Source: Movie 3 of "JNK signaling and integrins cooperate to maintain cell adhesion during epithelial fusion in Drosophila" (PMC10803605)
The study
The authors film living Drosophila embryos during dorsal closure, the stage when the lateral epidermis on both sides of the embryo normally moves over the back to meet at the dorsal midline. The gap between the sheets is occupied by the amnioserosa, a single-layered extraembryonic epithelium. They compare wild type embryos with mutants in JNK signaling or in an integrin subunit.

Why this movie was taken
It is the JNK-pathway mutant in a set of actin movies. The embryo is hep1/hep1 with no maternal contribution; hep encodes the kinase that acts on JNK, and hep1 is a hypomorphic allele. Ubi-LifeAct-YFP (grayscale, brighter where there is more filamentous actin) marks actin and cell outlines. Single panel, dorsal view, anterior left, confocal time-lapse compiled from optical sections. The printed clock runs from 00:00 to 18:47, read here as hours:minutes, which gives about 7 min per frame over 162 frames. Scale bar 30 µm.

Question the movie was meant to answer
How do the epidermis, the amnioserosa and their actin behave over time in a hep1 mutant embryo?

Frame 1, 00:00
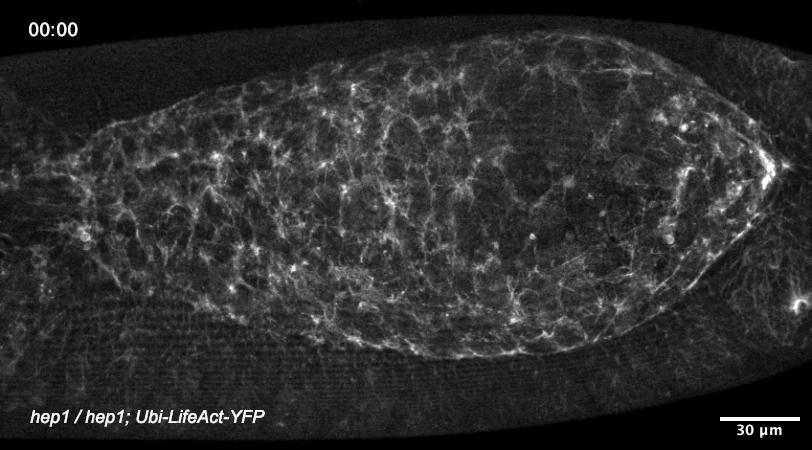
The epidermis and amnioserosa face each other across a dorsal opening that is still wide, about 260 by 120 µm, so closure is far from complete. In wild type, amnioserosa cells contract apically in pulses, shrink and eventually internalise. Epidermal leading-edge cells elongate toward the midline, assemble an actomyosin cable and extend protrusions that zip the sheets together at the canthi, while integrins help hold the amnioserosa to the epidermis and yolk. JNK, activated by the Hep kinase, acts in the leading-edge cells, switching on genes such as dpp and supporting their actin organisation. The experiment asks which of these parts falter when Hep function is reduced, maternally as well as zygotically.

At this point the amnioserosa is still a continuous-looking sheet, its cells outlined by LifeAct and bearing bright actin foci and meshwork that probably include contractile apical actin. The leading edge is uneven: actin forms a fairly continuous line around the posterior margins, strongest at the posterior canthus, but breaks into short segments and patches anteriorly, where the close-up shows no sustained cable. That fits weakened JNK output, though the curved embryo surface could also dim parts of the margin. One frame cannot show whether the sheets are advancing, stalled or pulling apart.

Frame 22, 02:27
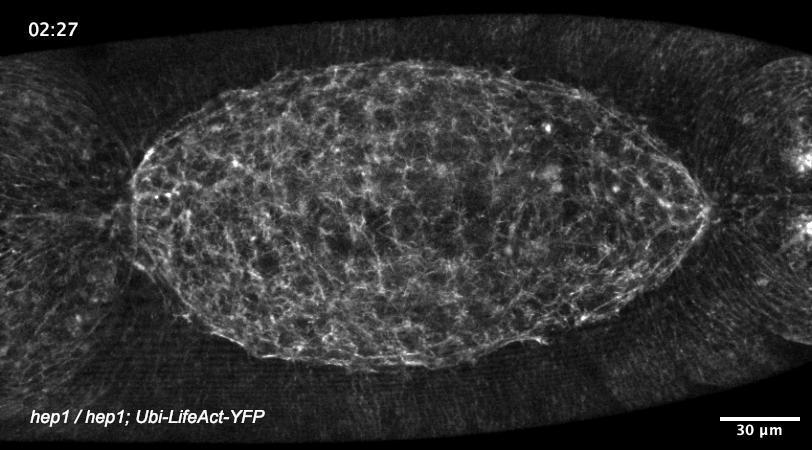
The hep1 embryo is still closing, but mainly from its ends. The dorsal opening shortens from about 265 to 215 µm while its width hardly changes (about 120 to 115 µm). Behind the posterior canthus the two epidermal flanks converge: the paired bright structures there, probably posterior spiracles, come together as the canthus moves away from them anteriorly. The canthus rounds, then sharpens by 02:27 with a faint midline seam behind it, consistent with zipping, although wider posterior tissue movement probably contributes.

The amnioserosa becomes a finer, denser actin mesh, most obviously posteriorly, where large sparse areas fill in. Its cells are probably shrinking apically, though a change in focal plane could contribute. The sheet shows no clear tear and remains joined to the epidermis.

Leading-edge actin now also lines parts of the anterior margin, so its earlier patchiness there was not fixed. The lateral margins remain ragged and scarcely advance, suggesting uneven tension or poor coordination, which could reflect weakened JNK signaling.

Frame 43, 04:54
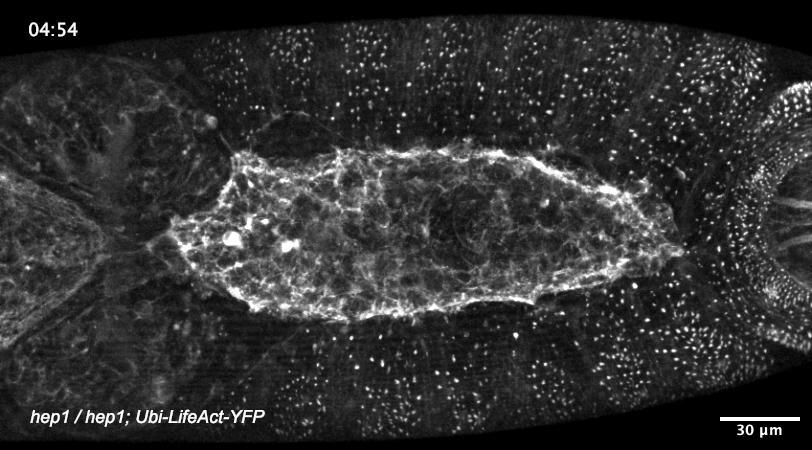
The hep1 embryo now narrows its dorsal opening quickly while failing at the anterior end. The width falls from about 115 to 65 µm, but the length only from about 215 to 195 µm, so the lateral sheets are moving inward while the posterior canthus, blunt and ragged for much of the interval, zips little. The amnioserosa is probably supplying much of this pull by contracting: its mesh compacts and actin thickens along its ragged borders.

Failure shows first as two small dark gaps by about 03:02, one beside an anterior corner and one in front of the canthus, just as actin gathers at that canthus. The corner gap rounds out by 03:16, the margin between the remaining attachments turns angular, and the gaps widen until the amnioserosa hangs from corner attachments and a narrow midline bridge. Rounded internal lobes, probably brain, show through. Attachment there is apparently giving way under tension, plausibly because integrin-based adhesion is weak, though epidermal tearing or defective head involution could contribute. Bright round bodies in the anterior amnioserosa may be dying cells or hemocytes.

Epidermal cells meanwhile form actin puncta in segmental bands, probably hair or denticle precursors, so differentiation proceeds despite failing closure.

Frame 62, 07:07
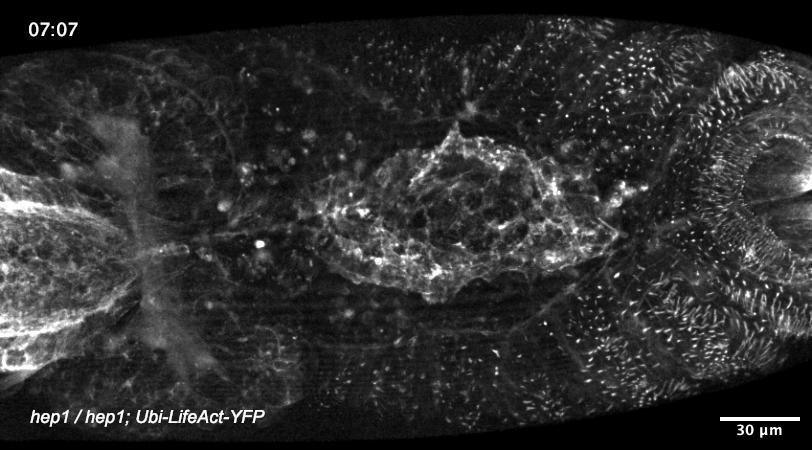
The hep1 amnioserosa is contracting into an isolated remnant instead of drawing the epidermis closed. The sheet shortens steadily from about 200 to 115 µm with little net narrowing, mostly because its anterior end recoils posteriorly. The anterior bridge stretches into a thin strand and has largely parted by 07:07, leaving a faint thread. Detachment also reaches the flanks: the epidermal hair field stays put or retreats slightly while a dark gap opens beside the amnioserosa. A pointed lateral tether and posterior strands mark probable surviving attachments. The amnioserosa outline therefore no longer measures the dorsal opening.

Its contractility apparently outlasts its anchorage, consistent with weak adhesion downstream of reduced JNK, though tearing within either tissue remains possible. Rounded bodies scattered along the broken margins may be shed, dying amnioserosa cells or hemocytes. A transverse band between the exposed lobes is probably brain neuropil.

Posterior epidermal puncta lengthen into actin-rich hairs, so differentiation continues independently of closure.

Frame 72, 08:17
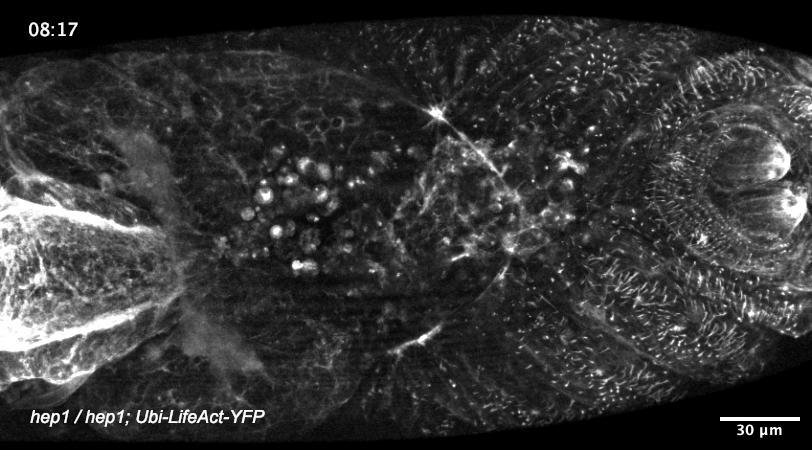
The hep1 epidermis now pulls together posteriorly as the amnioserosa breaks down. The lateral tether to the amnioserosa releases by about 07:42, and actin then concentrates along the freed epidermal margins. Lines of epidermis fan into a bright focus on each flank, and by 08:17 actin-rich edges run from near these foci to a canthus roughly 40 µm further anterior. Part of that shift comes from the whole posterior end moving anteriorly. The margin probably contracts much like a wound purse string, so reduced Hep function does not abolish cable assembly, although the bunching suggests uneven tension.

The amnioserosa dims into a loose, shrunken mesh, with fragments lying behind the new edge, so it is probably disintegrating and sinking beneath the epidermis. Round bodies accumulate anterior to it, probably dying amnioserosa cells, hemocytes or both.

The anterior stays open. The exposed, tapering, actin-rich organ, possibly pharynx, brightens and shifts posteriorly with the brain, either through muscle differentiation or because it has moved into focus.

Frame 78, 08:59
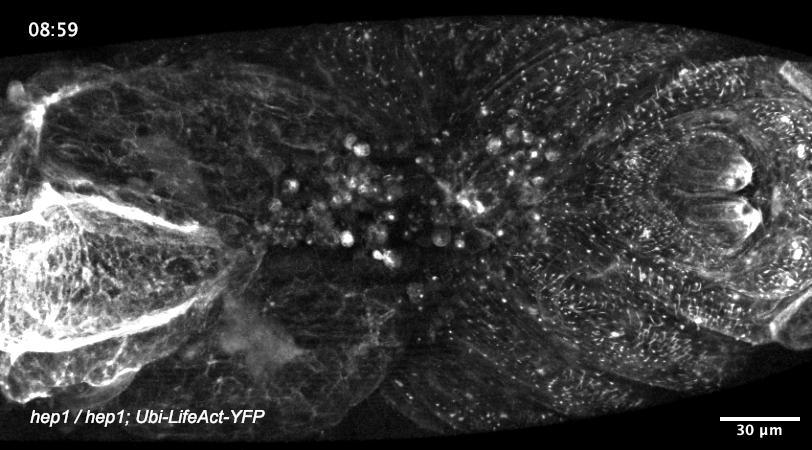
The freed posterior epidermal margin of the hep1 embryo contracts like a purse string and draws the flanks together in the middle of the back. The actin-rich edge on one flank thickens and bows, then shortens from about 40 µm to a small focus by 08:52 while its outer end moves some 20 µm toward the midline; epidermal folds now fan into this pinch. The opposite edge fades by about 08:31, so it may have disassembled or left focus, and fusion of the two is not shown.

The amnioserosa mesh disappears, with round bodies multiplying where it lay, which supports breakdown and internalisation, though some may be hemocytes engulfing debris.

Both ends move toward the pinch, the exposed anterior organ by about 20 µm and the posterior spiracles by about 15 µm, so the dorsal side is shortening. Contraction of the margin probably contributes, perhaps with body-wall muscle. The pinch lies behind the brain, leaving the anterior uncovered. Transverse strands sharpen in the anterior organ, fitting pharyngeal muscle.

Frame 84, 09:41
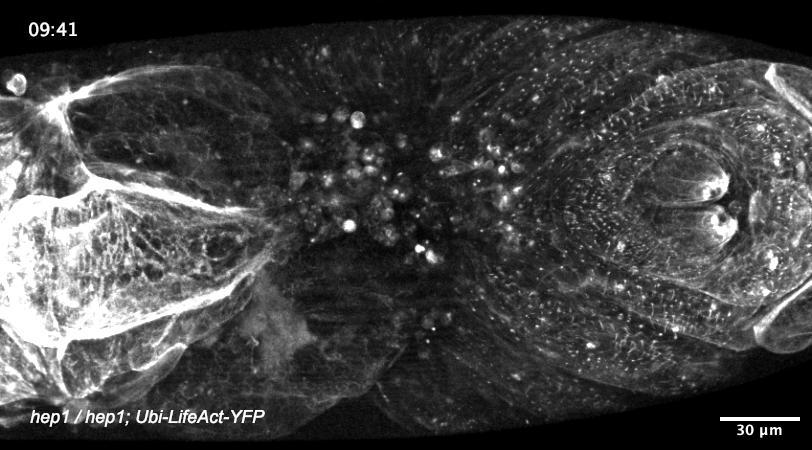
The hep1 embryo keeps shortening along its dorsal side, pulling the uncovered head organs and the posterior epidermis toward each other. The exposed anterior organ advances unevenly, its lateral corner moving about 17 µm posteriorly while the spiracles move about 8 µm anteriorly. The bright actin focus at the epidermal pinch has faded by about 09:13, so the purse string there was transient, or has left focus. Because the shortening outlasts it, body-wall muscle or continuing contraction of the head tissues is probably involved.

The organ moves farther than the lateral anchor beside it (about 8 µm), and tissue between them stretches into a taut, actin-rich strand. More of the organ emerges anteriorly, with transverse strands and fibres fanning from its flank, which strengthens the pharyngeal muscle reading without proving it.

Round bodies persist around the pinch, with no clear clearance of the amnioserosa debris. The epidermis does not advance over the head, and a midline seam is still not shown.

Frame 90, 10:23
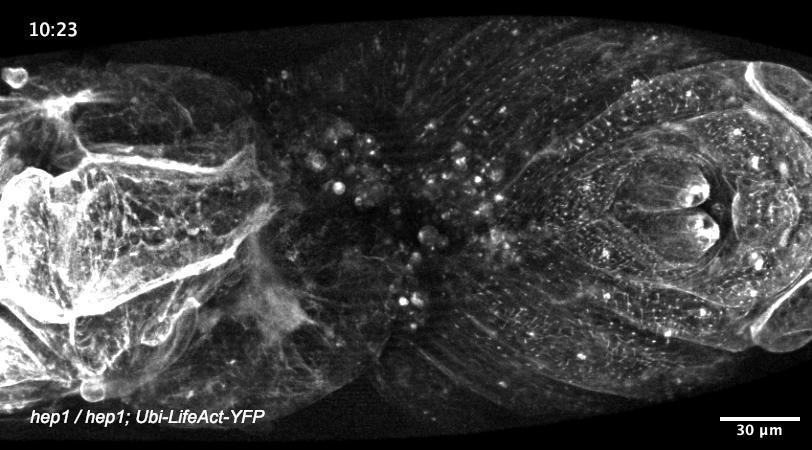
The hep1 embryo keeps shortening, but now mainly from the rear. The spiracles move another 7 µm or so toward the head, while the exposed anterior organ stops moving posteriorly and swings sideways. Its corner shifts about 7 µm toward the nearby lateral anchor, shortening the strand between them, and its opposite edge follows. The strand may be recoiling or contracting, though push from the other flank is possible. The actin arc over the adjacent brain lobe also fades, so part of that load path may have released or left focus.

The organ's tapered rear end opens to a blunt mouth roughly 25 µm wide as one actin-rich edge flares outward, suggesting altered tension or more exposed tissue. Clearer transverse strands still fit pharyngeal muscle, without distinguishing contraction from rotation.

Posterior epidermal folds narrow toward the pinch, and hairs persist there. Round bodies shift and some dim, but clearance is not established. No epidermis advances over the head, so the anterior defect persists.

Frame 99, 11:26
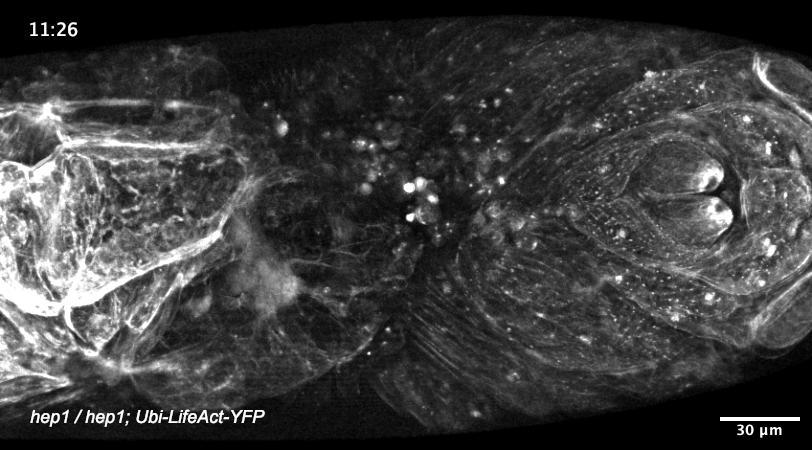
The hep1 embryo probably begins to twitch, then stops shortening and, mostly after 11:12, partly lengthens again along the back. From 10:30 to 10:37, and again at 11:19, the posterior spiracles appear as displaced, overlapping images, as expected if the body jerks while a stack is collected, so some body-wall muscle is probably contracting. By 11:26 the exposed anterior organ has withdrawn about 7 µm toward the head while the spiracles have shifted roughly 5 µm posteriorly and 6 µm sideways. Opposite movements at the two ends point to relaxation or stretch rather than simple drift, and the sideways shift suggests some rolling too. Longitudinal actin striations sharpen in the epidermis beside the pinch, perhaps folds under tension or underlying muscle.

From about 10:58 an actin-rich cord extends from the lateral anchor alongside the organ, reaching about 60 µm by 11:26. It may be a stretched tissue edge or a muscle fibre coming into focus. The strand joining organ and anchor shortens further.

Round bodies drift posteriorly and cluster near the pinch, opposite to the organ's retreat, so it is not simply carrying them. Hemocyte migration or local flow is possible, but amnioserosa debris remains uncleared. The head is still uncovered.

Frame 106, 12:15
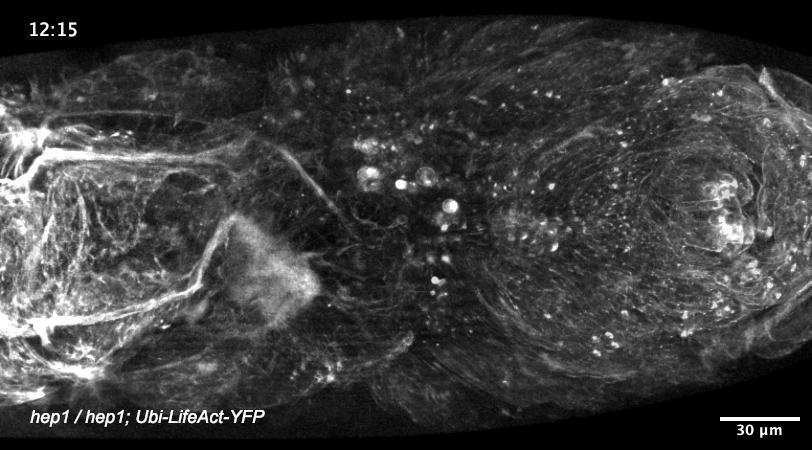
The hep1 embryo's exposed head keeps withdrawing anteriorly while the organ's posterior end opens. Its corner retreats about 8 µm; the bend in its actin-rich edge moves a similar distance anteriorly and about 12 µm outward, mostly after 11:54, so the edge kinks sharply. A diffuse, fan-shaped, actin-rich tissue, probably brain neuropil, lies against the edge's free end and may pull on it. Folded webbing between organ and lateral anchor fades by 11:54, perhaps through slackening or loss of focus. Transverse fibres separate into arcs, compatible with stretched or relaxing pharyngeal muscle.

From about 12:01, a strand behind the organ becomes clearer, reaching roughly 50 µm by 12:15. It could be a muscle, tracheal branch or stretched tissue edge.

The spiracles move backward, then partly return, and most stacks here show them smeared or doubled. The twitches have therefore become frequent, which supports fluctuating muscle activity with rolling over steady recoil. Some round bodies now have actin-rich rims around dim centres, suggesting hemocytes containing engulfed debris, or swollen dying cells. The epidermis still does not cover the head.

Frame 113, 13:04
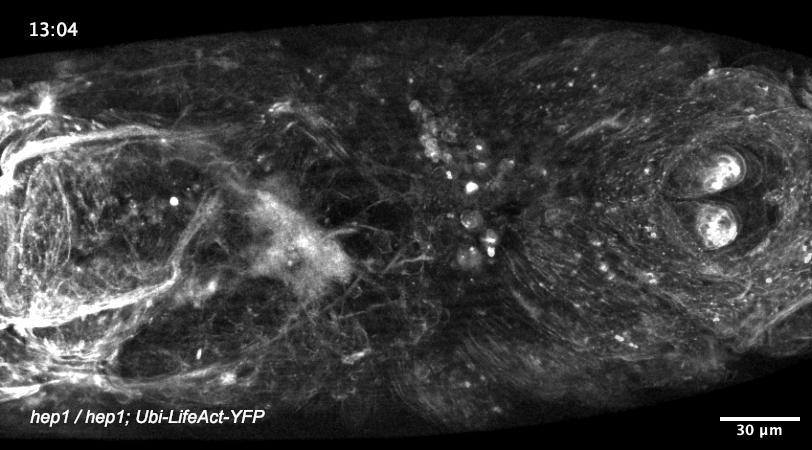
The hep1 embryo's exposed anterior organ now separates from the fan-shaped tissue, probably neuropil, behind it. A gap opens at the free end of the organ's edge by 12:22. The bend in that edge then retreats about 10 µm toward the head, while the fan's tip moves about 13 µm posteriorly. The edge stays kinked after losing visible contact, which weakens the earlier suggestion that the fan was pulling on it; contraction or stiffness within the organ is likelier. Fine, branching strands emerge between the fan's tip and the epidermal pinch, and could be nerves, tracheae or tissue drawn out by this movement. The strand behind the organ resolves into parallel fibres before fading, which favours muscle.

The round bodies gather into a narrow transverse band before the epidermal pinch, perhaps swept there by shifting tissue or held at the margin. The spiracles smear in several stacks up to 12:50 and are sharp again at 12:57 and 13:04, so the body keeps twitching and then pauses. Their apparent merging was motion, not a change in the spiracles themselves. The epidermis still does not advance over the head.

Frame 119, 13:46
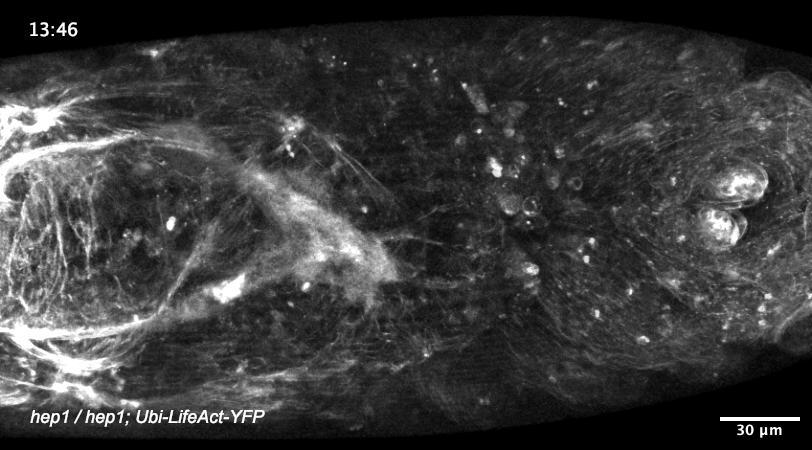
The hep1 embryo's fan-shaped, probably neuropil tissue keeps moving posteriorly and draws out into a V whose two arms run back toward the organ's edges. Its tip advances about 18 µm, fairly steadily and fastest near the end, while the spiracles move forward by 13:18 and then swing back past their starting point. Fluctuating body shortening therefore cannot account for all of it; sustained pull from behind, perhaps through nerve cord condensation, is one possibility.

One arm now runs into the organ's edge, so the separation described earlier was local rather than complete. The organ's kinked free edge thins and its bend shifts about 15 µm outward, while its transverse fibres spread apart, fitting stretch or relaxation of pharyngeal muscle. A compact actin-rich body on the other arm brightens by 13:18 and moves posteriorly with it; it could be a muscle attachment or dying cells.

The round bodies loosen from their band and shift roughly 15–20 µm posteriorly, some now over the epidermis. They remain uncleared, and the head remains uncovered.

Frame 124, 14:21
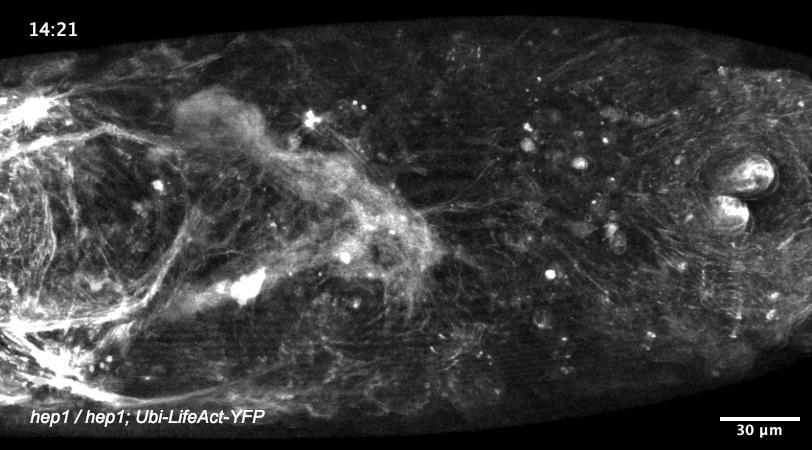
The hep1 embryo's probable brain neuropil keeps moving posteriorly, and more of it is exposed. The V's tip advances another 15 µm or so, while the compact body on one arm moves only about 7 µm, so the tissue is still being drawn out. The spiracles fluctuate and end about 4 µm further back and 5 µm to one side, so lengthening or drift of the whole body explains less than a third of the advance. From 14:00 a smooth, rounded lobe about 30 µm across emerges at the anterior end of the other arm and is continuous with it. This favours displaced brain over torn epidermis, although bulging and movement into focus look alike here. A small actin-poor pocket persists within the tip, perhaps cell bodies or a passing tract.

The exposed organ's posterior edge loses its kink and bows into a rounded outline, so its open mouth was probably partly an effect of tension or viewing angle. Near the arm, parallel fibres bundle by 14:07 and separate again around a bright attachment, fitting muscle.

The round bodies scatter posteriorly over the epidermis, so they are not held at its margin. The head stays uncovered.

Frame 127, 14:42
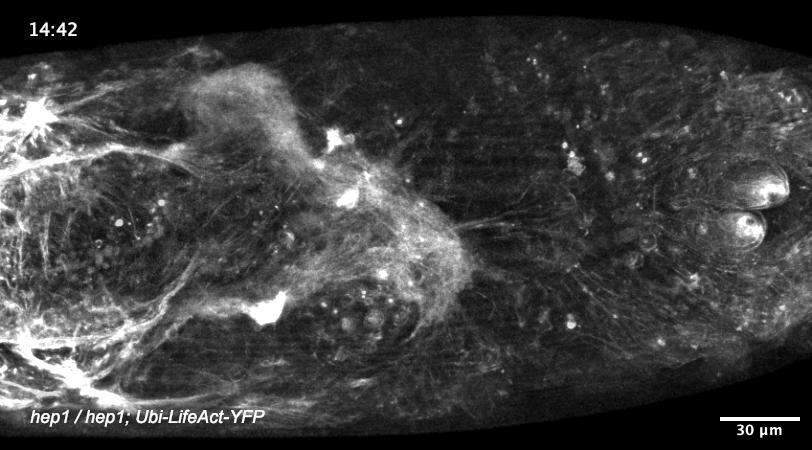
The hep1 embryo's probable brain neuropil continues to slide posteriorly, but its two sides deform differently. The V's tip moves about 12 µm. The spiracles move about 5 µm the same way, so body lengthening or drift explains only part of it. The rounded lobe enlarges from about 30 to 40 µm and joins its arm through a narrower neck, fitting a displaced brain hemisphere that is bulging or rising into focus. A tether of fine strands stays at the tip, compatible with pull from behind but not proving it.

A star-shaped, actin-rich cell or muscle attachment beside this arm moves inward as the strand between them shortens, suggesting contraction or recoil. A second bright body appears on the arm only at 14:42, so it probably came into focus.

The exposed organ's rounded posterior border breaks into splayed fibres and its transverse bands weaken, so that outline was temporary. Over the epidermis, round bodies change places within minutes, favouring free drift over steady migration. The epidermis still leaves the head uncovered.

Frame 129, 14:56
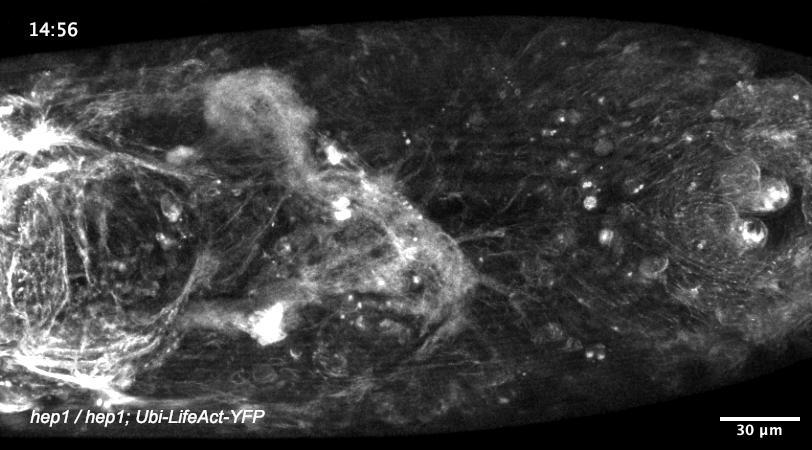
The hep1 embryo twitches here, and its probable brain neuropil makes no net progress posteriorly. At 14:49 the V's tip lies about 6 µm further back and then returns nearly to its starting level, but the spiracles jump about 4–5 µm and return with it and are smeared in that stack. The excursion is therefore largely whole-body movement and says little about pull on the neuropil. The rounded lobe ends about 4 µm further posterior while the tip and spiracles end within about 1 µm of where they began along the body, so the arm between lobe and tip shortens slightly and this side may be catching up or recoiling. Fine, curving and branching strands persist around the tip, fitting nerves or tracheae.

In the exposed anterior organ, transverse fibres reappear as bowed, ladder-like bands while one lateral edge loosens into strands and its anchor moves inward by about 9 µm. This supports muscle changing tension or rolling into view, so the earlier weakening of the bands was not lasting disassembly.

One bright body on the neuropil arm appears as two rounded bodies, which would favour cells such as hemocytes over a muscle attachment, although motion during these stacks could also double it. Posteriorly, several round bodies show rims and bright crescents, suggesting engulfed debris or dying cells, but no clearance. The epidermis still does not cover the head.

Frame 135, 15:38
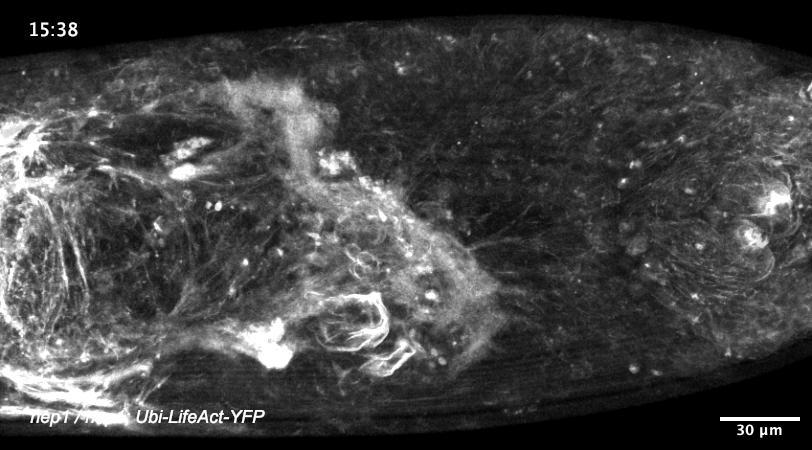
The hep1 embryo now exposes a curved, actin-rich ribbon beside the probable brain neuropil, next to the compact bright body. It appears by 15:03 as a small curved element, bends into a narrow wavy strand by 15:17, and from 15:24 shows several parallel strands, reaching a loop about 25 µm across at 15:38. The embryo twitches meanwhile: the spiracles are doubled at 15:24 and 15:38, and the bright body beside the ribbon swells in the same stacks. Some of the parallel strands, and the separate fragment beside the final loop, may therefore be repeated images of one ribbon caught while it moved, although several strands are also present at 15:31, when the bright body is sharp. Visceral muscle, a detached muscle fibre or a torn tissue strand could look like this.

The neuropil's tip fluctuates but ends about 7 µm further posterior, with the rounded lobe following similarly while the spiracles barely shift, so its slide has slowed rather than ended. At 15:38 the exposed organ's posterior border dissolves into faint strands, which the twitch is enough to explain.

Fewer large round bodies remain over the epidermis, but drift or focus could explain this as well as clearance. The head stays uncovered.

